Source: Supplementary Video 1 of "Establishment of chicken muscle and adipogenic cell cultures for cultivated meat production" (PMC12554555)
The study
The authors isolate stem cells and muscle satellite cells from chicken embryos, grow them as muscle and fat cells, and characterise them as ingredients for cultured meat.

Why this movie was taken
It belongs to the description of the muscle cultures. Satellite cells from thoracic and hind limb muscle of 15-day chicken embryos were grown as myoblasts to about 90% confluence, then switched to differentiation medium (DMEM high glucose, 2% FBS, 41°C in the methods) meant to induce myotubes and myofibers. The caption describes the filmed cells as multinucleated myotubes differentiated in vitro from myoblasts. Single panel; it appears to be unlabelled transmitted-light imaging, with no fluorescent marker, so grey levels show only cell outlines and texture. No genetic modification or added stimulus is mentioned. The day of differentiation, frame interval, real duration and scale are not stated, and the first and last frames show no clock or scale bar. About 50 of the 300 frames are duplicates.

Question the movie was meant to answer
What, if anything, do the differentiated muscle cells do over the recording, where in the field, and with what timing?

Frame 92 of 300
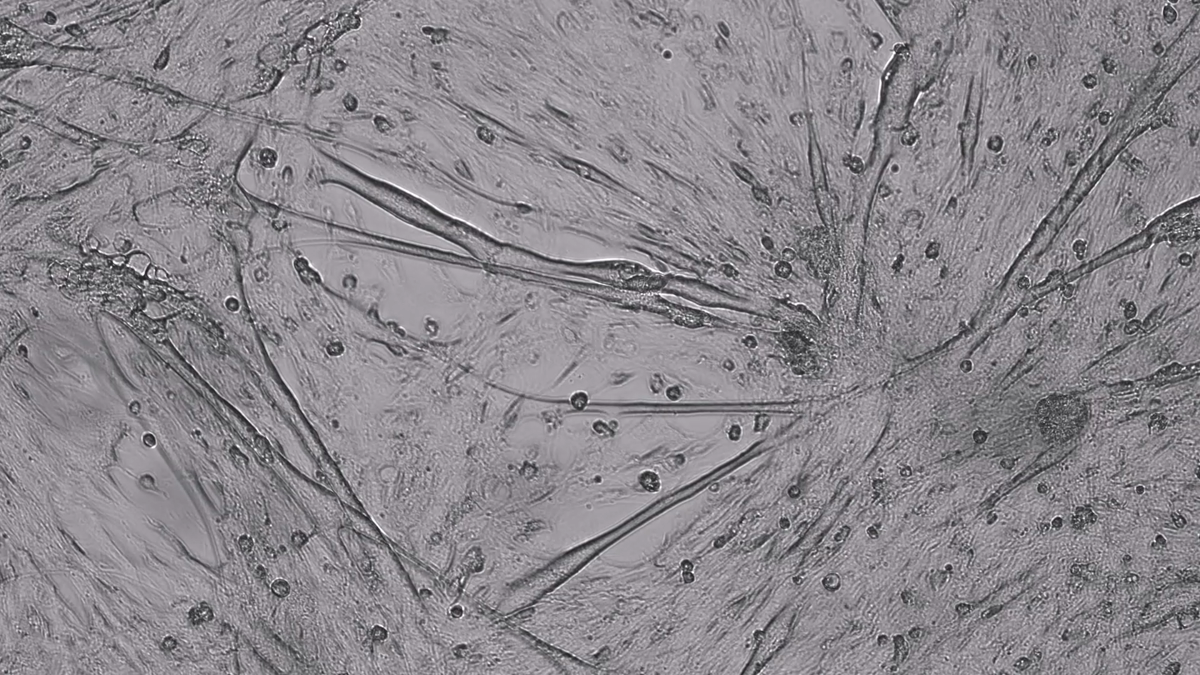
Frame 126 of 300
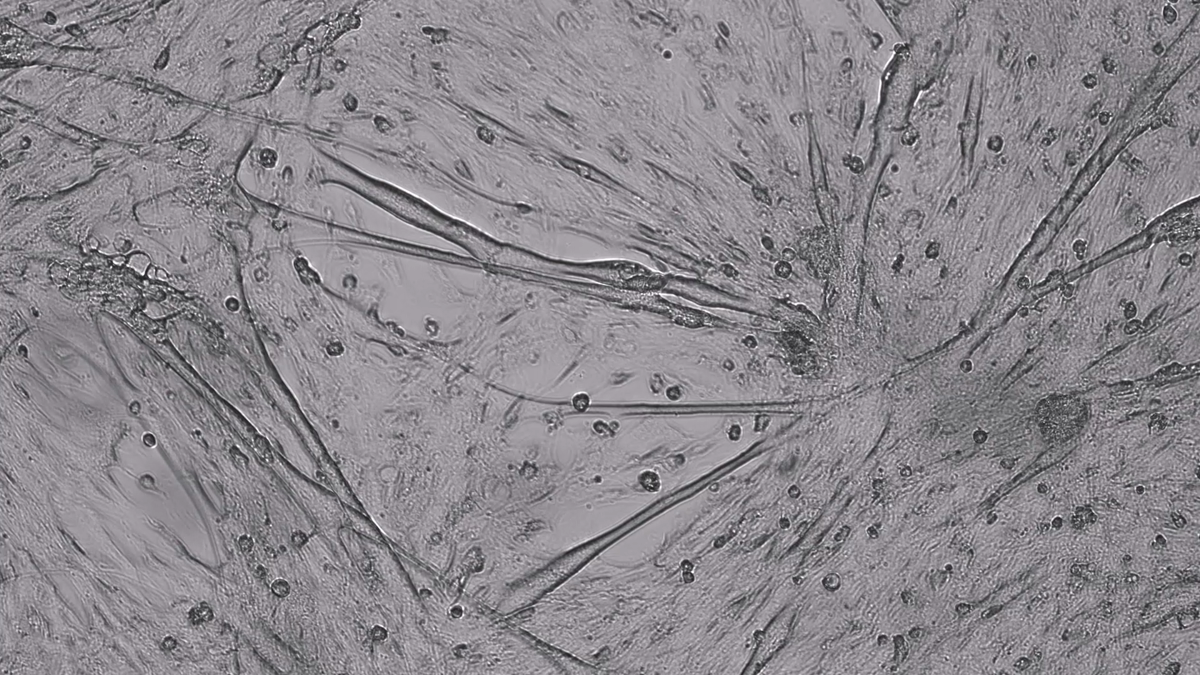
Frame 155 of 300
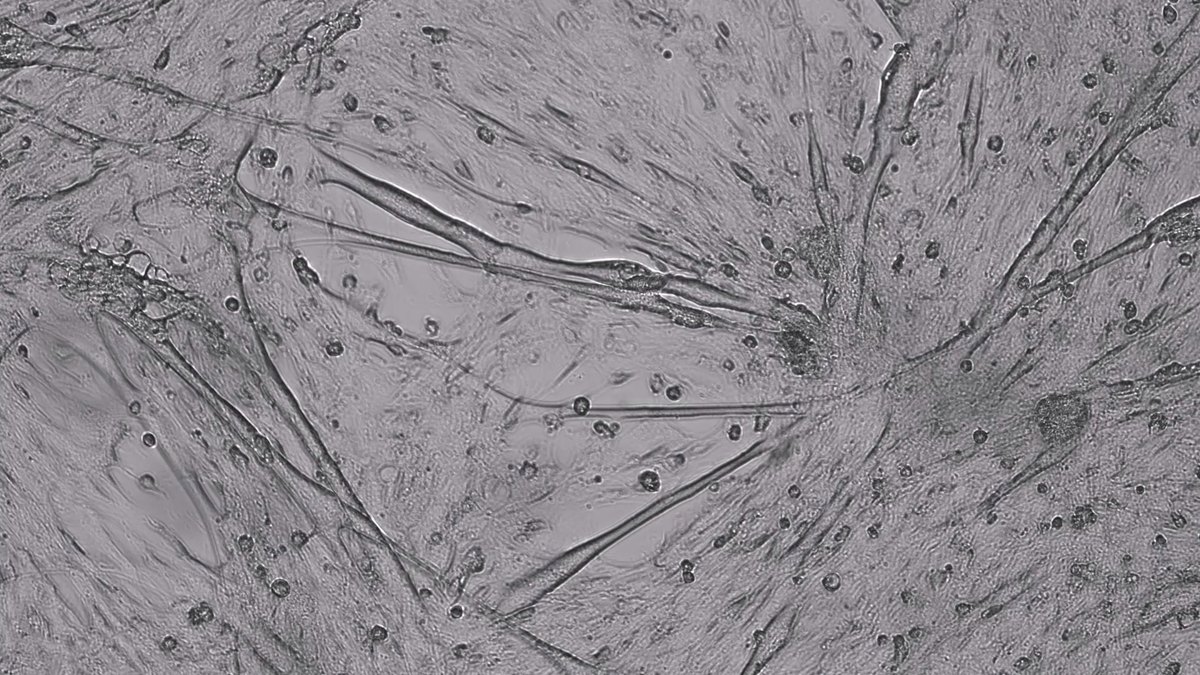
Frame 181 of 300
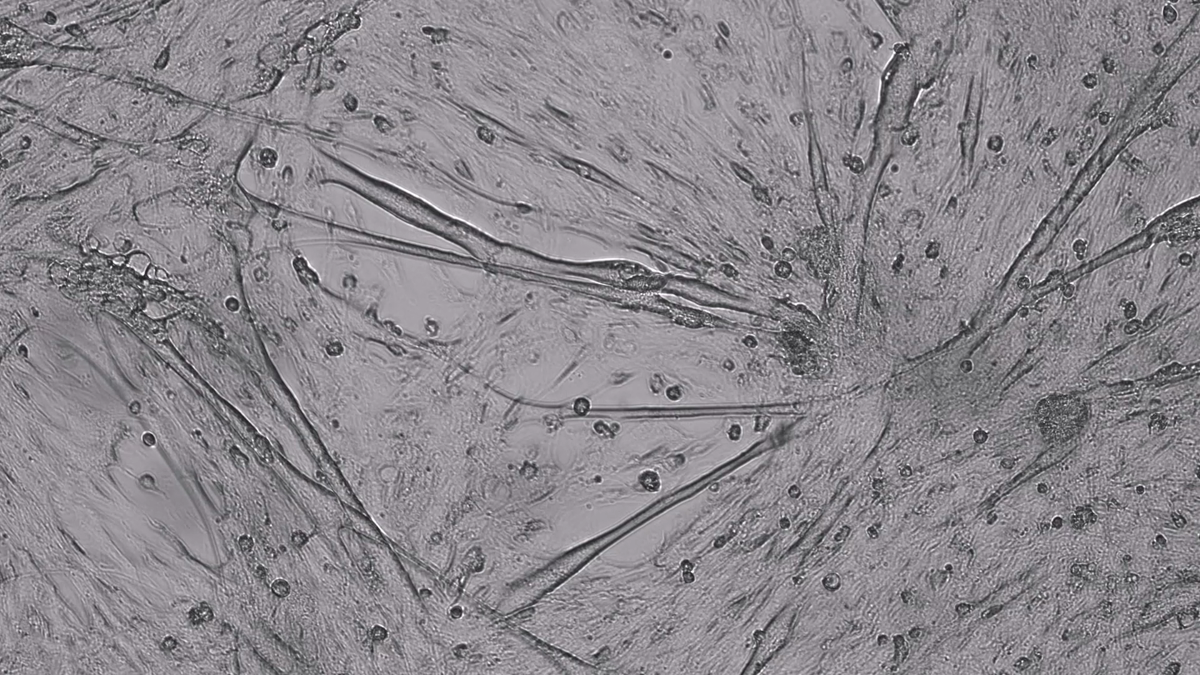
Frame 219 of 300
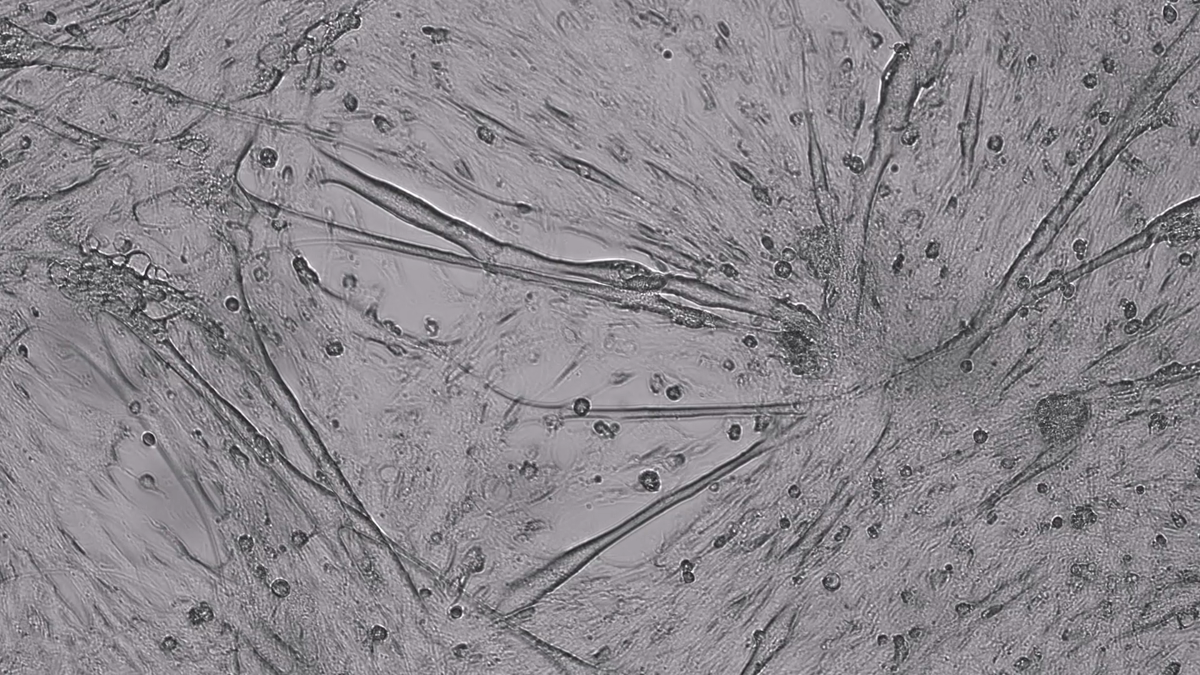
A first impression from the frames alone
Relaxation has a delayed faster phase at almost the same latency in both cycles. Seen: after each abrupt straightening the tube returns slowly, then faster about 43 frames after onset (frames 133-137 and 270-273), then slows again. Established: isolated myofibrils show a slow, nearly linear phase followed by a faster one when activation ends. Inference: a simple geometric account is unattractive, because the sideways bow of a nearly straight cable held at both ends should grow fastest when it first lengthens, not later. The constant latency therefore favours timed loss of activation, such as the end of a calcium plateau or of a burst of action potentials, or an anchor that yields at a set tension. Which of these applies is open, and the slow phase is long compared with the rise.

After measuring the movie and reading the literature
Cultured muscle tube relaxes slowly, then lets go
In one movie of one cultured chicken muscle cable, all three recorded relaxations were slow at first, then about two to four times faster for a few frames, then slow again, and in the two whose start was filmed the speed-up came about 41 to 43 frames after the contraction began.

What cannot be tested comes first. The cause of the fast phase needs calcium, voltage, force or sarcomere records, or beats of unequal size, and this movie has none. Everything below concerns one cable in one field, with three relaxations, two of them with a visible start.

A thin muscle cable runs from the central hub to an anchor at upper left and carries a round cell. It and its two attachments are the main moving structures in the field. Each beat straightens it abruptly and shortens its path by about 1.2%. It then lengthens steadily, speeds up for about four to seven frames, and creeps. This occurred in 3 of 3 relaxations, including one already under way at frame 1. Static regions show nothing comparable.

The reader's refutation test was whether the fast phase disappears in axial length. It does not: it is in path length, end-to-end distance and hub motion, though weak at the left end. Path length and sideways position are almost linearly related, so bowing geometry does not create it. The cable is curved at rest, however, so the reader's reason about a nearly straight cable does not apply.

Latency is 42 frames in both measurable beats by path length and hub motion, but sideways markers give 42.5 and 40.5, with intervals that do not overlap at x=700. "Almost the same" is fair; "constant" is too strong for two beats. The frames that look duplicated still contain tube motion, so they do not need removing.

The inference from latency to timed loss of activation is only partly supported. Path length at the kink also matches between the two beats, as a threshold would predict, while hub position does not (63% against 82% recovered). More than half of the length has returned beforehand. A simpler reading is the classical relaxation of striated muscle, in which a slow linear phase ends when weaker sarcomeres give and a faster one follows (PMC7932984). That fit is only moderate: the fast phase here is modest, and much lengthening comes before it. I put it at about 60%, timed switch-off at about 20%, and a yielding attachment at about 13%.

The source paper reports spontaneous rhythmic contraction, and I found no relaxation measurement in the passages or figures examined. I found no report of this kink in cultured chicken myotubes in open papers, but the phenomenon is well known in muscle. What remains is a modest new case, seen in one cable.

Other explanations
1. Timed end of activation (action-potential burst, plateau potential or calcium plateau), about 20%. For: equal latency by path length and hub motion in 2 of 2 beats; spontaneous rat myotubes fire bursts (PMC5095645). Against: lateral markers differ by 2 frames; half of the recovery precedes the kink; n = 2, with near-equal amplitudes. Untested directly.
2. Attachment yielding at a set tension or position, about 13%. For: path length at the kink is 617.6 and 617.3 px, and left-end recovery is 55% in both beats. The earlier beat is at 618.4 px with a drifting rest position. Against: hub recovery differs (63% and 82%); no visible slip, and hub rest position changes only 0.73 to 0.65 px between beats. Not excluded.
3. Two cells relaxing separately, about 5%. Against: at 3 positions in 2 beats, both dark lines make the fast step by similar amounts (for example 1.36 and 1.43 px at x=700). The lines may be two edges of one tube. At x=740 their spacing widens from about 5.8 to 6.4 px on contraction and falls partly during the fast step, which could be local thickening, defocus or debris; cells mechanically tied together are not excluded.
4. Geometry of bowing, under 1%. Against: path length and lateral position correlate at r = 0.999, and the kink is in both.
5. Codec, duplicates, drift or drifting debris, about 1%. Against: checks.

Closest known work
Nearest: PMC7932984 (opened, a check, passages). Myofibrils relax in a slow, seemingly linear phase, then a fast exponential one begun by sarcomere give; it says this parallels intact skeletal fibres after maximal tetanus (citing Huxley and Simmons, Cleworth and Edman, Edman and Flitney, none of which I opened). Same: order and shape. Differs: force rather than length, imposed calcium removal. Left as new: only that a spontaneously beating chicken myotube cable shows a similar kink, 3 of 3 times. 
PMC5095645 (opened): spontaneous rat myotube contraction with action-potential bursts; no relaxation shape in passages read. 
PMC7221809 (opened): spontaneous contraction of chicken embryo muscle cultures; no relaxation kinetics in passages read. 
PMC8173222 (opened): chick culture review; mentions spontaneously contracting myotubes, no kinetics in passages read. 
Long-lasting chick myotube action potentials are a lead from memory only; checks found no open paper to test it.

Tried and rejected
Gradient tracking locked on to wrong minima after onset; replaced by template matching and dense flow. Templates on a bead near the tube and at mid-tube did not follow the tube. Flow along the featureless tube was not used. Removing duplicates was rejected because the tube moves in those frames; my first report called them padding, which was wrong. Timer versus threshold was undecided: path length and left end agree between beats, hub position does not. Seconds were not assigned.

